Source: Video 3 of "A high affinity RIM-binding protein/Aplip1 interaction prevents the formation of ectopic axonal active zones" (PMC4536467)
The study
The authors ask how scaffold proteins of the presynaptic active zone, such as Bruchpilot (BRP) and RIM-binding protein (RBP), are carried along Drosophila axons, and test the part played by Aplip1, an adaptor protein previously implicated in kinesin-dependent transport of synaptic vesicles.

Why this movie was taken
It is one of the two-colour live recordings used to look at Aplip1 and scaffold proteins in the same axons. An intact third-instar larva, anaesthetised with desflurane, carries Aplip1 tagged with GFP and a BRP fragment (BRP-short) tagged with the red fluorescent protein straw, both expressed with the OK6-Gal4 (motoneuron) driver. No mutation is mentioned. Single merged confocal panel of a nerve, the axons running left to right; green is presumably Aplip1-GFP and red BRP-short-straw, with overlap yellow, though the caption does not state the colours. According to the methods, axons were imaged just after leaving the ventral nerve cord; which end of the frame is nearer the cell bodies is not marked. 0.414 s per frame, played at 5 times real time. No clock or scale bar is visible in the frames.

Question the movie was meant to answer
How do the Aplip1 and BRP-short signals behave in the axons over time, and how do they relate to each other?

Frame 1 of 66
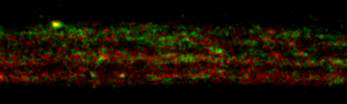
This nerve is a bundle of motoneuron axons, each a supply line between a cell body in the ventral nerve cord and neuromuscular synapses in the body wall. BRP, like most presynaptic protein, is made in the cell body, so active-zone scaffold must travel the axon's microtubules, carried outward by kinesins, while dynein carries cargo back. Scaffold proteins are sticky, so they probably have to be packaged and kept from assembling en route. Aplip1, the fly JIP1 homologue, binds kinesin light chain and could link such packets to the motor; if so, Aplip1 and BRP-short should share the same spots and move together.

At the start, both proteins fill the axons as a grainy, streaky haze, probably soluble or finely dispersed protein, with Aplip1 relatively stronger along one flank of the nerve and BRP-short toward the other, perhaps because axons express the two transgenes unequally. Against this, one compact spot at the nerve's margin is rich in both proteins, a candidate shared packet, and a few fainter mixed spots lie deeper. Mid-nerve, another spot is dominated by Aplip1, with a weaker BRP-short signal, so the two proteins need not be present in fixed proportion. Overlap at this resolution does not prove binding, and one frame cannot tell travelling packets from parked ones.

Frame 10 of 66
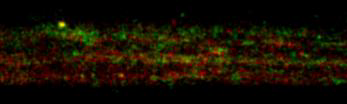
The packet rich in both Aplip1 and BRP-short behaves as one motor-driven unit, but not a steady traveller. It advances along the nerve margin by roughly its own length in the first 1.7 s, stalls, then slips back part of the way by about 3.3 s. Both signals stay together through the reversal, so they probably sit on the same cargo. Two mixed spots deeper in the nerve hold still, which rules out drift of the larva. Such back-and-forth suggests kinesin and dynein both acting on the packet, although tethering or local movement of the axon could contribute.

Along the same margin, a fainter, mostly BRP-short spot appears to run steadily the opposite way, roughly ten times faster than the shared packet's advance, passing almost half the field by about 2.5 s. Some BRP-short may therefore travel with little Aplip1, though a dim Aplip1 signal could be lost in the haze. Without a marked cell-body end, neither direction can be called outward.

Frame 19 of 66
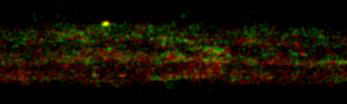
The shared packet now breaks from back-and-forth movement into a sustained one-way run, as expected when one team of motors gains control. It stands still until about 4.1 s, regains the ground it lost, then from about 5 s glides along the nerve margin without reversing, covering roughly five of its own lengths in 2.5 s, nearly three times faster than its first advance. The deeper mixed spots stay put, so this is travel within an axon, and local axon movement or a lasting tether no longer explains the packet's behaviour well.

Aplip1 and BRP-short remain in one compact spot throughout the run, which strengthens the case for shared cargo. Kinesin linked through Aplip1 could be pulling, but mammalian JIP1 also engages dynein's partner dynactin, so Aplip1's presence alone does not identify the motor.

Meanwhile the parked, Aplip1-rich spot mid-nerve carries about half as much BRP-short again between roughly 3.7 and 7.0 s, then loses it, while its Aplip1 shows no matching rise. A BRP-short cargo may have paused there briefly, so a spot can gain and lose one protein without the other.

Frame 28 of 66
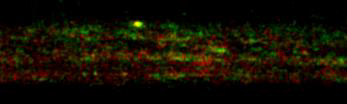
The shared packet finishes its run and stalls, showing that even its directed travel comes in bursts. It eases off at first, is quickest between about 8.3 and 9.1 s, matching its pace in the earlier run, then slows and by about 9.9 s has halted, having added roughly four of its own lengths. It has crept only slightly further by 11.2 s. Unlike its first stall, this one brings no clear slip back so far.

Aplip1 and BRP-short stay together through both the run and the stop, so the packet does not halt by shedding most of its Aplip1. The pause more likely arises further down the chain: motors letting go or being switched off, opposing motors engaging, or the end of a microtubule, where synaptic vesicle precursors pause in C. elegans motor neurons (PMC7873188).

A fainter BRP-short spot with little visible Aplip1 now follows along the same margin. It comes into the field at about 7.9 s, travels the same way about twice as fast as the shared packet, and stops by about 10.4 s, well behind it. Scaffold with and without visible Aplip1 thus moves in the same direction, and both cargoes stall within a second of each other, though not at the same place.

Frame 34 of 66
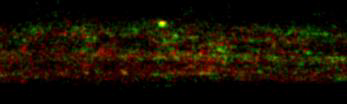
The shared packet restarts in the direction it was already travelling, so its last stall was a pause rather than the prelude to a reversal. It creeps until about 12.0 s, runs at a little above its earlier pace until about 12.8 s, then slows again by 13.7 s, having gained roughly three of its own lengths. This burst is shorter than the previous two and again has no slip back.

Keeping one direction across a stop suggests that the same class of motor stays attached and re-engages. Because axonal microtubules are almost all oriented plus-end-out, that motor could even rebind to a neighbouring microtubule without changing course. A brief obstacle would look the same. Aplip1 and BRP-short travel together throughout; the slight offsets between them do not grow with speed, so they are not a lag of one protein behind the other.

The BRP-short spot that follows along the same margin stays paused, and a mixed spot near the opposite margin remains parked. From about 12.8 s two new BRP-short spots without visible Aplip1 come in from the same end as the follower, one at the opposite margin and one deeper in the nerve, the deeper one at more than twice the shared packet's running pace. More than one axon is therefore delivering scaffold in this direction.

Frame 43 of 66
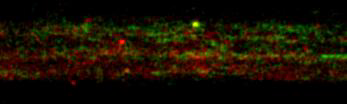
The axons carry BRP-short in several packets with little visible Aplip1, alongside the shared packet and mostly in the same direction. The one deeper in the nerve pauses until about 14.9 s, then runs roughly twice as fast as the shared packet's own run and crosses more than a quarter of the field in this interval; along its path Aplip1 is no stronger than the haze. The spot that recently came in at the opposite margin halts from about 14.1 to 15.7 s, then moves on past nothing visible, still short of the parked mixed spot ahead of it.

The follower on the shared packet's margin leaves its long pause near 15 s and advances, but from about 16.1 to 17.0 s slips back roughly half of that gain. Scaffold without visible Aplip1 can therefore also switch direction. The shared packet itself nearly stalls until 14.9 s, creeps until 15.7 s, then runs on, gaining about four of its lengths overall, with both proteins still together. The different starts and speeds point to each cargo being driven separately.

Visible Aplip1 therefore does not seem necessary for scaffold movement, though untagged Aplip1 or dim Aplip1-GFP could be present, or another adaptor could recruit the motor. At 17.4 s an Aplip1 streak that lies mid-nerve at the field's edge brightens, with no motion established.

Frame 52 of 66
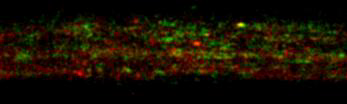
Several scaffold cargoes now move the same way, each in its own rhythm, as expected if every packet has its own motors. The shared packet creeps until about 18.2 s, speeds up, hesitates near 19.5 s, then holds a steady run, gaining five to six of its lengths with Aplip1 and BRP-short still together. The deeper BRP-short spot runs, slows between about 19.0 and 20.3 s, then runs again, crossing a fifth of the field. A new BRP-short spot enters near the opposite flank at 19.0 s and travels at more than twice the shared packet's pace, without a pause, gaining on the slower BRP-short spot already moving along that margin. The follower on the shared packet's margin recovers the ground it lost and passes beyond it, pauses near 19 to 20 s, then creeps on, while a deeper mixed spot stays parked.

The fastest packets again show little Aplip1, so visible Aplip1 does not predict speed. Packet size, motor number or their activation may matter more. The Aplip1 streak at the field's edge flares again near 18.6 to 19.5 s and then fades toward its usual level without a traceable path. An Aplip1-rich patch has been there since the start, so it is more likely a standing patch than a passing carrier.

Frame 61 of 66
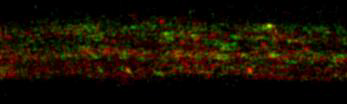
The axons keep several scaffold cargoes moving the same way at very different speeds, so pace seems to be set cargo by cargo or axon by axon. Near the opposite flank, one BRP-short packet runs without an obvious pause across almost half the field, passing a parked mixed spot and then, near 22.8 s, apparently overtaking the slower BRP-short packet at that margin, as expected of motors that stay engaged on a track of their own, probably in a different axon. The shared packet covers about a sixth of that distance, three to four of its lengths, hesitating near 22 s and again near 24 s. The deeper BRP-short spot appears to pause until about 22.4 s, sprints, then slows.

The dim BRP-short spot trailing the shared packet nearly matches its average pace despite showing little Aplip1. This again argues against Aplip1 content setting speed; a shared local track or crowding might slow both.

The shared packet looks richer in Aplip1 from about 22.4 to 24.0 s, mainly because its BRP-short signal dips, then is more balanced again. No BRP-short spot splits away, so a focus shift or noise is likelier than unloading.

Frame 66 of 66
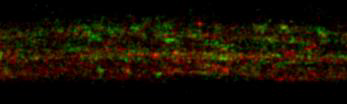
The BRP-short packet near the opposite flank, which had just run across almost half the field, now reverses. It holds still until about 25.3 s, backs up slowly, then from 26.1 s retreats at roughly half its earlier pace. Its neighbours keep their direction or stay parked, so the nerve is not shifting. This cargo probably carries both kinesin and dynein, with control passing between them. A new arrival taking its place cannot be fully excluded, but no other spot was seen approaching from that side. While it stands still, a faint Aplip1 signal, barely above the haze, sits on it, so little visible Aplip1 need not mean none.

The shared packet gains about two lengths in small steps, with Aplip1 and BRP-short still together at the end, both dimmer. The trailing BRP-short spot covers more than twice that distance, which weakens my suggestion that a shared track or crowding slowed both. A deeper BRP-short spot lingers until about 25.7 s, then sprints ahead.

Overall, Aplip1 and BRP-short can travel persistently as one unit, consistent with an adaptor on scaffold cargo, but co-movement alone cannot show that Aplip1 drives it.

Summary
Motoneuron axons carry active-zone scaffold from cell body to synapse in packets, moved along microtubules by kinesin and dynein. Here one packet rich in both Aplip1 and BRP-short behaved as a single cargo, covering about two-thirds of the field in 26.9 s. It first advanced, stalled and slipped back (0–3.3 s), probably under opposing motors. It then ran one way from about 5 s, halted near 9.9 s, restarted around 12 s, and continued in bursts to the end without another clear reversal. Aplip1 and BRP-short stayed together through runs, stops and the early slip.

Other packets carried BRP-short with little visible Aplip1. One ran fast the opposite way in the first 2.5 s. One followed the shared packet along its margin from about 7.9 s, and from about 12.8 s others moved the same way, some at more than twice the shared packet's pace; one apparently overtook a slower packet near the opposite flank. The follower slipped back at about 16–17 s, and the fast flank packet reversed at about 25.3–26.9 s. Other mixed spots stayed parked, so the nerve itself was steady. Transport is therefore controlled cargo by cargo, with much of both proteins remaining as axonal haze.

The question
The movie answers this partly. Aplip1 and BRP-short can travel as one unit: the shared packet keeps both signals from frame 1 through frames 19, 34 and 52 to frame 66, where it is dimmer. Chance overlap is unlikely to survive a reversal and repeated stops. The association is not universal: along the paths of the moving BRP-short packets, Aplip1 was at or barely above haze level, and Aplip1-rich spots stayed parked or had no proven motion. Only one clear shared packet was followed, so frequency is unknown. Co-movement does not show direct binding or that Aplip1 drives transport. The cell-body end is not marked. In two companion recordings described as anterograde, one of them with Aplip1 and RBP, the shared packets cross the frame in the same direction as here, so the shared packet is probably anterograde if the nerves were mounted alike.

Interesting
First, BRP-short packets with little visible Aplip1 often outran the shared packet. They might use another adaptor or untagged Aplip1, or differ in size or motor number. I am fairly sure of the speed difference, less sure that Aplip1 is absent. Tracking many packets with endogenously tagged Aplip1, and in aplip1 mutants, would test this.

Second, the shared packet paused and usually resumed in the same direction. The same motor class may re-engage, or obstacles or microtubule ends may interrupt it. The pauses are clear, their cause is not. Marking microtubule ends and mapping whether pauses recur at the same places would separate these.

Third, a BRP-short packet reversed after a long run, suggesting that it carries both motors. I am fairly sure, since its track is unbroken and no other spot was seen approaching, though a new arrival could still have replaced it. Photoactivating single packets would confirm identity; partial kinesin or dynein knockdown, with axon polarity marked, would show which motor drives each direction.

